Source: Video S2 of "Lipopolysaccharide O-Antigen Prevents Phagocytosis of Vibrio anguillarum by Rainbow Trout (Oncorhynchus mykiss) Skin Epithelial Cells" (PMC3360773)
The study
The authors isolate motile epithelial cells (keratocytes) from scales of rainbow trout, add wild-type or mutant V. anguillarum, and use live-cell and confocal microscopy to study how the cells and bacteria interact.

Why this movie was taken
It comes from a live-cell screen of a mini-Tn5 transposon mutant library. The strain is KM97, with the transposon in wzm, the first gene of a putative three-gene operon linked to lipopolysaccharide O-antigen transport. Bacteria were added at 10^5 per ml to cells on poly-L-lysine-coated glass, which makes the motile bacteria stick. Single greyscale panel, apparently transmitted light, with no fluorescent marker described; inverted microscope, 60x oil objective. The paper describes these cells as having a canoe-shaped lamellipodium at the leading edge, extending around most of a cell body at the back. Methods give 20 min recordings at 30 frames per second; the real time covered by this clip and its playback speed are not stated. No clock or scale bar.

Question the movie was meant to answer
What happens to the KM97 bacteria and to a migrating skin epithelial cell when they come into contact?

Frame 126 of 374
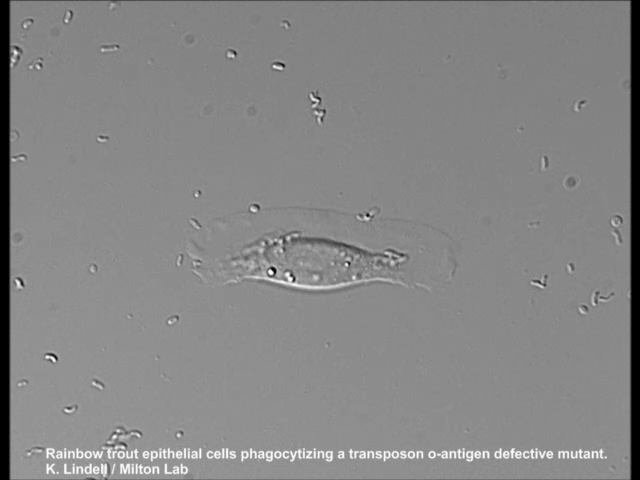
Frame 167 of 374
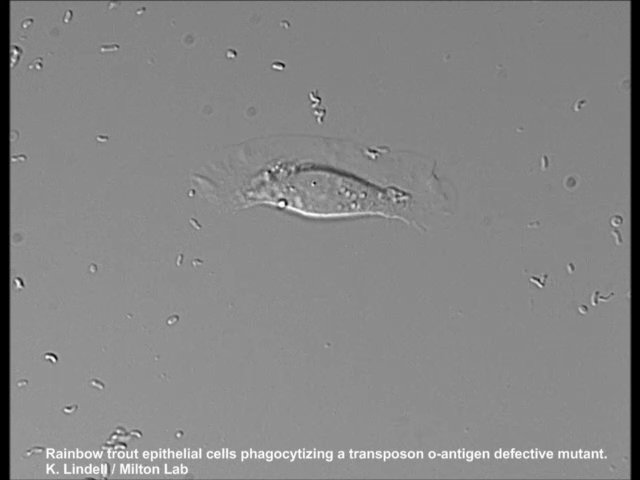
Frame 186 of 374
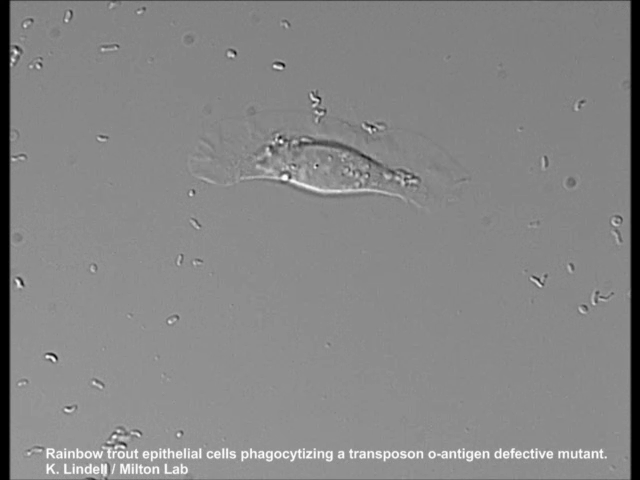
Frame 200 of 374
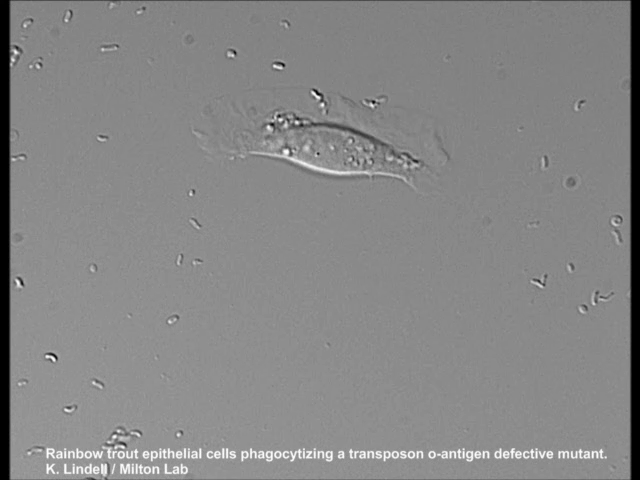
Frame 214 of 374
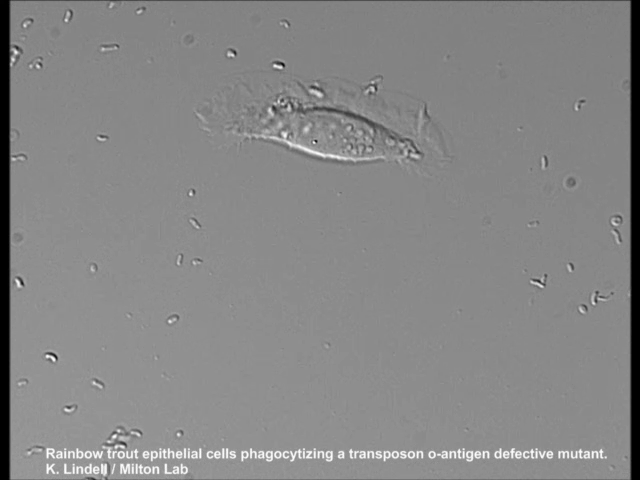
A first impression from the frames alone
Captured rods almost reach the cell body, then jump back to the leading edge faster than the cell moves. Seen: around frames 138-160 the pair turns in place in a notch while the body catches up and nearly touches it. Between 160 and 167 it moves forward to near the margin by clearly more than the body advances in the same frames. Established: rearward actin flow carries bound cargo inward, not outward. Inference: either a stretched membrane link or the notched lamellipodium recoiled, or a new burst of protrusion refilling the notch threw the rods forward. Capture here looks like a reversible mechanical state with stored force, which the background does not describe.

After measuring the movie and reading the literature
Captured bacteria spring forward from near cell body
In one event, two bacteria held in a dent in a crawling fish skin cell's front edge stood still while the cell body caught up with them, were carried just ahead of it, and then moved back towards the front edge within one image interval, about five times as far as the cell moved; the cause was not tested.

The cause of this event could not be tested: there is no membrane or actin label, no non-motile control, and only one interval covers the jump. What follows is one event, one pair, one cell.

A fish keratocyte crawling over stuck bacteria usually draws them from its front edge towards the body. Here one pair of the O-antigen mutant KM97 reverses, and tracking confirms it.

The pair rides near the edge until about frame 129. It then stands almost still in the image from 131 to 145 (y 208 to 205) while the body advances 25 pixels and the edge folds into a notch around it. So the approach is not rearward movement over the glass: the cell overtakes the pair. From 148 to 156 it travels with the body, 12-14 pixels ahead of the ridge. Between 159 and 161 (160 is a repeat) it moves 19.6 pixels forward while the body moves 4; the median rod step is 1.5 and the next largest 6. A separate patch match gives 18 pixels, at a poor correlation of 0.44. Drift is under one pixel and there is no splice. The pair stays near the edge for about 65 frames before going inward again.

The notch becomes shallower in the same interval, about 17-22 to 8 pixels, while the traced left margin advances only 3-5; right-flank tracing often failed. I lean to a bond near the body giving way and a tensed edge or link recoiling, about 45%. The strongest evidence against comes from the wild-type movie S1, where one blurred bacterium over the lamellipodium moves forward across several frames and off the cell with no notch. The KM97 pair also turns and blurs before its jump. Loose, swimming or swinging bacteria therefore stand at about 35%. 'Stored force' is unproved.

The jump of a captured pair was found in 0 of 5 other movies: S1, S3, S4 and S5 by body-frame kymographs, S7 only coarsely. The neighbouring captured particle in the same cell went inward with no forward step above 5 pixels.

The source paper describes transport along the lamellipodium to the body and uptake. The text I read and Figures 1, 4 and 5 report no reversal. The nearest opened papers describe macrophages prising bacteria off a surface with elastic fimbriae and beads moving rearward on lamellipodia. What remains is a real, single, unreported reversal of ordinary capture that needs repeats.

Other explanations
1. Bacteria loose on or above the lamellipodium, moving by swimming, drift or swinging about one attached end, then caught at the edge (about 35%). For: turning and blur at 147-160; strain not described as non-motile; in S1 one blurred bacterium goes forward over the lamellipodium across several frames and another moves freely in front of the edge. Against: both members shift together by about 20 px, they land at the notch mouth and stay, the margin convergence moves too, and the S1 bacterium left the cell with no notch change. Not excluded.
2. Burst of actin protrusion refilling the notch (about 10%). Against: traced left margin advances only 3-5 px in that step and no other rod step exceeds 6 px. Slower refilling may explain the drift to the edge in 161-177.
3. Apparent shift from focus or DIC change (about 8%, together with all remaining mixed causes): blur fits, but focus alone is unlikely to give 20 px (inference).
4. Splice, dropped frames, drift or identity swap (about 2%): body step normal, drift under 1 px, no second pair appears or remains.

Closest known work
Nearest opened: PMC3791455 (passages): macrophages lift surface-bound E. coli; a filopodium holds the bacterium, the lamellipodium pushes underneath, and stretched fimbriae are said to recoil when tension falls. Same: surface-adherent bacteria, mannose-sensitive binding, elastic linkage during pick-up. Differs: macrophages; fimbrial recoil argued from earlier force work; no forward jump of a captured bacterium in the passages read. Left as new: one captured pair returning from beside a keratocyte's body to its edge in one interval as the notch shallows.
PMC5299216 (opened by passages): polylysine beads on fibroblast lamellipodia move rearward by actin polymerization-driven flow. Differs: rearward only in the passages read; no recoil.
Abstracts only: PMC3086868 (adhesion sets keratocyte edge shape); PMC8918985 (high front membrane tension reported in keratocytes); PMC6689027 (pulling on filopodia with beads); PMC12462119 (salmon keratocytes and bacteria). Six searches; none gave a keratocyte returning captured bacteria to its edge. Classic work on stepwise filopodial pulling, recalled from memory, was not found and so not tested.

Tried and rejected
A first automatic tracker lost the rods in body texture after frame 144; its later values were discarded and replaced by a seeded track with the body masked. The right-hand margin trace was unreliable beside a stationary fold at y about 180, so recoil of that flank is not quantified. Upward steps in the S5 kymograph (about frames 77 and 145) were a bacterium first visible ahead of the margin and separate bacteria at the margin, not captured rods jumping. Outward traces in the S1 kymographs were checked: a blurred bacterium crossing the lamellipodium forward, which counts for the free-bacterium rival, and a bacterium moving outside the edge. The first step of the particle control (8 px, frames 76-77) is a seed offset, and its last matches (153-156) are near the body and less certain. Drift, splice and duplicate-frame explanations were rejected.

